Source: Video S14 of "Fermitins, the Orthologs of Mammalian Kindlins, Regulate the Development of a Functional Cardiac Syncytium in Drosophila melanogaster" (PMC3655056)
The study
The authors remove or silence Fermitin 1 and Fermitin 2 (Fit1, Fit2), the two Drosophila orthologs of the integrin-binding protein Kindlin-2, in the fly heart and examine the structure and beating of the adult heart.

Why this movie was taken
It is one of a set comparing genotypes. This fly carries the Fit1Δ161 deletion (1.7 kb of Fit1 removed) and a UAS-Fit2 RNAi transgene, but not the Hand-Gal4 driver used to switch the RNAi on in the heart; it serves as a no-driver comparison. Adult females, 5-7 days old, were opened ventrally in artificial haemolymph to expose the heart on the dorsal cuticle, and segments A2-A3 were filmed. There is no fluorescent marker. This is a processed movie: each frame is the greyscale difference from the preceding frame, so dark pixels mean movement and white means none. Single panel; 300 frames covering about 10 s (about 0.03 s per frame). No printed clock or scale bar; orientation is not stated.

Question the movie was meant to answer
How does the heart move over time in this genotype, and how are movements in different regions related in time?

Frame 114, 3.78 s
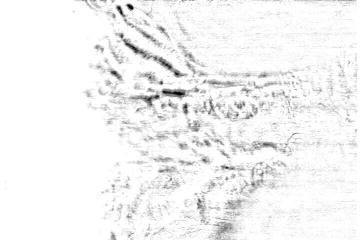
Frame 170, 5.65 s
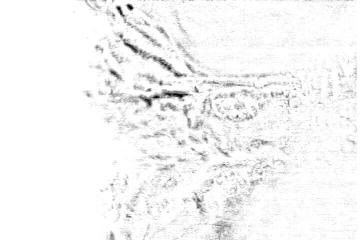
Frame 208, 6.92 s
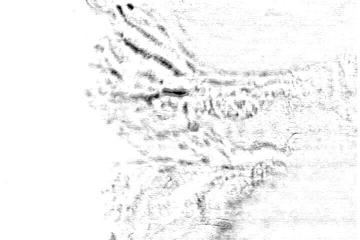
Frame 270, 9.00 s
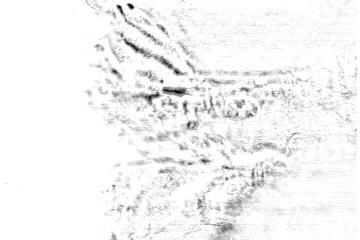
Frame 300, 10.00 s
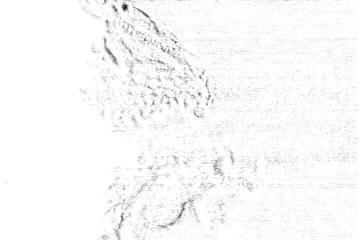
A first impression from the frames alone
One sharp edge bounds both the late-rest slip and the first contraction movement. At 8.83 and 10.00 s, moving fibres end abruptly along a curved line just past the round body while tissue beyond is almost still. The much fainter late-rest slips end at nearly the same place (2.27, 3.11, 4.55, 7.99, 9.13 s). The notes put the delay across it at about two frames. Because the edge also limits weak motion before the main stroke, a fixed structural boundary is plausible as well as slowed conduction: a valve or ostial cell, a segment junction, a matrix attachment, or the margin of the ventral longitudinal muscle. If it lies in the ventral muscle layer, the step may not report the cardiomyocytes beneath.

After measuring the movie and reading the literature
First heartbeat movement stops at a fixed line
In one fly's heart the first visible movement of each beat stops at a fixed line beside a fold in the wall before the tissue beyond joins in about 30 ms later, but much of this head start belongs to a narrow strip at the fold, and the cause cannot be told from movement alone.

Two limits come first. Whether excitation is delayed at this edge cannot be tested from wall motion, and the structure cannot be identified without staining this heart. One test also came out against the wider reading: away from the edge, the upper wall shows little or no head start.

The first reader saw the earliest movement of each beat end at a curved line past a round body. I measured it in S13, the unprocessed recording of the same heart, by aligning 23 beats at sub-frame precision. The line is real and fixed: on the thick-strand wall the edge lies at x = 211-215 in 12 of 12 samples in the first half-frame, with motion of 5.3 to its left and 0.7 to its right. A smoothly moving front would have shifted. Adjacent strips differ in 23 of 23 beats, median 0.97 frame, about 32 ms, half the reader's two frames. Removing the round body leaves this unchanged, and a simulated shift shows similar sensitivity on both sides. The facing wall has a similar step in 23 of 23 beats.

But much of the upper step is a narrow early strip. It also leads the tissue to its left in 23 of 23 beats. Tissue farther left leads the far side by only 0.33 frame at quarter-maximum, and at half-maximum lags in 16 of 23 beats. The lower wall keeps a broader lead, above 0.5 frame in 15 of 23 beats, although its edge is less steady and texture less equal. A third lag lies near x = 300, so 'one edge' is too simple.

The late-rest slips are mostly the foot of the contraction: four of five cited frames lie 1.0-1.4 frames before onset, and the strips viewed grow into the stroke.

None of three other testable hearts shows the full pattern. Equally large local steps do occur in two: one wall of w1118 (20 of 20 beats) and both walls of S5 (30 of 30 and 26 of 30), without a broad upper lead. Step size alone is therefore not distinctive.

At rest the upper edge adjoins a curved ridge at the foot of the fibre fan. I infer an early-moving fold, perhaps an ostial lip or cell border. The paper's zero-lag statistic and Figs 2, 4, 5 and 6 do not report it. The nearest work concerns block between segments in disease models. This is a real but modest single-heart observation.

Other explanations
1. Early-moving fold or flap (local mechanics: pull by the fan or by contraction out of view, taken up at a compliant fold), no delay in activation: about 60%, overlapping the best explanation. For: the strip at the fold leads tissue on both sides, 23/23 beats. Against: it does not explain the broad lower-wall lead.
2. Smooth travelling contraction alone: about 10%. Against: the edge stays at 211-215 px. For: a general left-to-right lag exists here and in S9.
3. Focus or texture boundary: about 5% for the upper edge, about 20% for part of the lower edge.
4. Local patches of early and late signal produced by the frame-difference measure: about 20% as explanation of the exact lag size. For: opposite-sign steps in the same and other hearts.
5. Ventral longitudinal muscle margin: about 20%, untested. Fig 5C panel 3, another heart of this genotype, shows prominent lengthwise fibres and no obvious break in the visible stretch.
6. Separate late-rest event: about 10%; only frame 274 might qualify.
7. Loss of Fit1: under 5%; the S11 heart does not show a comparable clear step and the paper reports normal synchrony.

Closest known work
Nearest opened: PMC6908436 (passages). In wild-type adult hearts calcium peaks align with contraction onset along A3-A4; in Mbl/Bru-3 misregulation adjacent segments beat at different rates. Same: timing compared between neighbouring regions of semi-intact adult hearts. Differs: disease-related block, not a fixed edge of first movement in a regular heart.
PMC11925464 (passages): adult valves of two cells each; structural candidate. PMC5044875 (passages): adult ostia from segmental Svp cells; structural candidate. PMC10130661 (passages): review, conduction blocks on high-fat diet. PMC10822924 (alary muscles, title/abstract only).
What is left as new: one heart in which the first movement is bounded by a fixed line. Specialised papers named there (Wasserthal 2007; Sláma 2010; Meyer 2023) were not opened, so absence from print is not established.

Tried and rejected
Absolute-difference reading of S14. Moving front as sole cause. Texture artefact for the upper edge. Round body alone as source of the upper lag: with its rows excluded the lag remains 0.97 frame, 23/23 beats. Two-frame delay. Two broad upper-wall compartments in sequence: not supported. My first statement that other hearts show only smaller or graded differences: wrong, steps of equal size occur in S9 and S5. Optical flow could not separate pull from contraction.

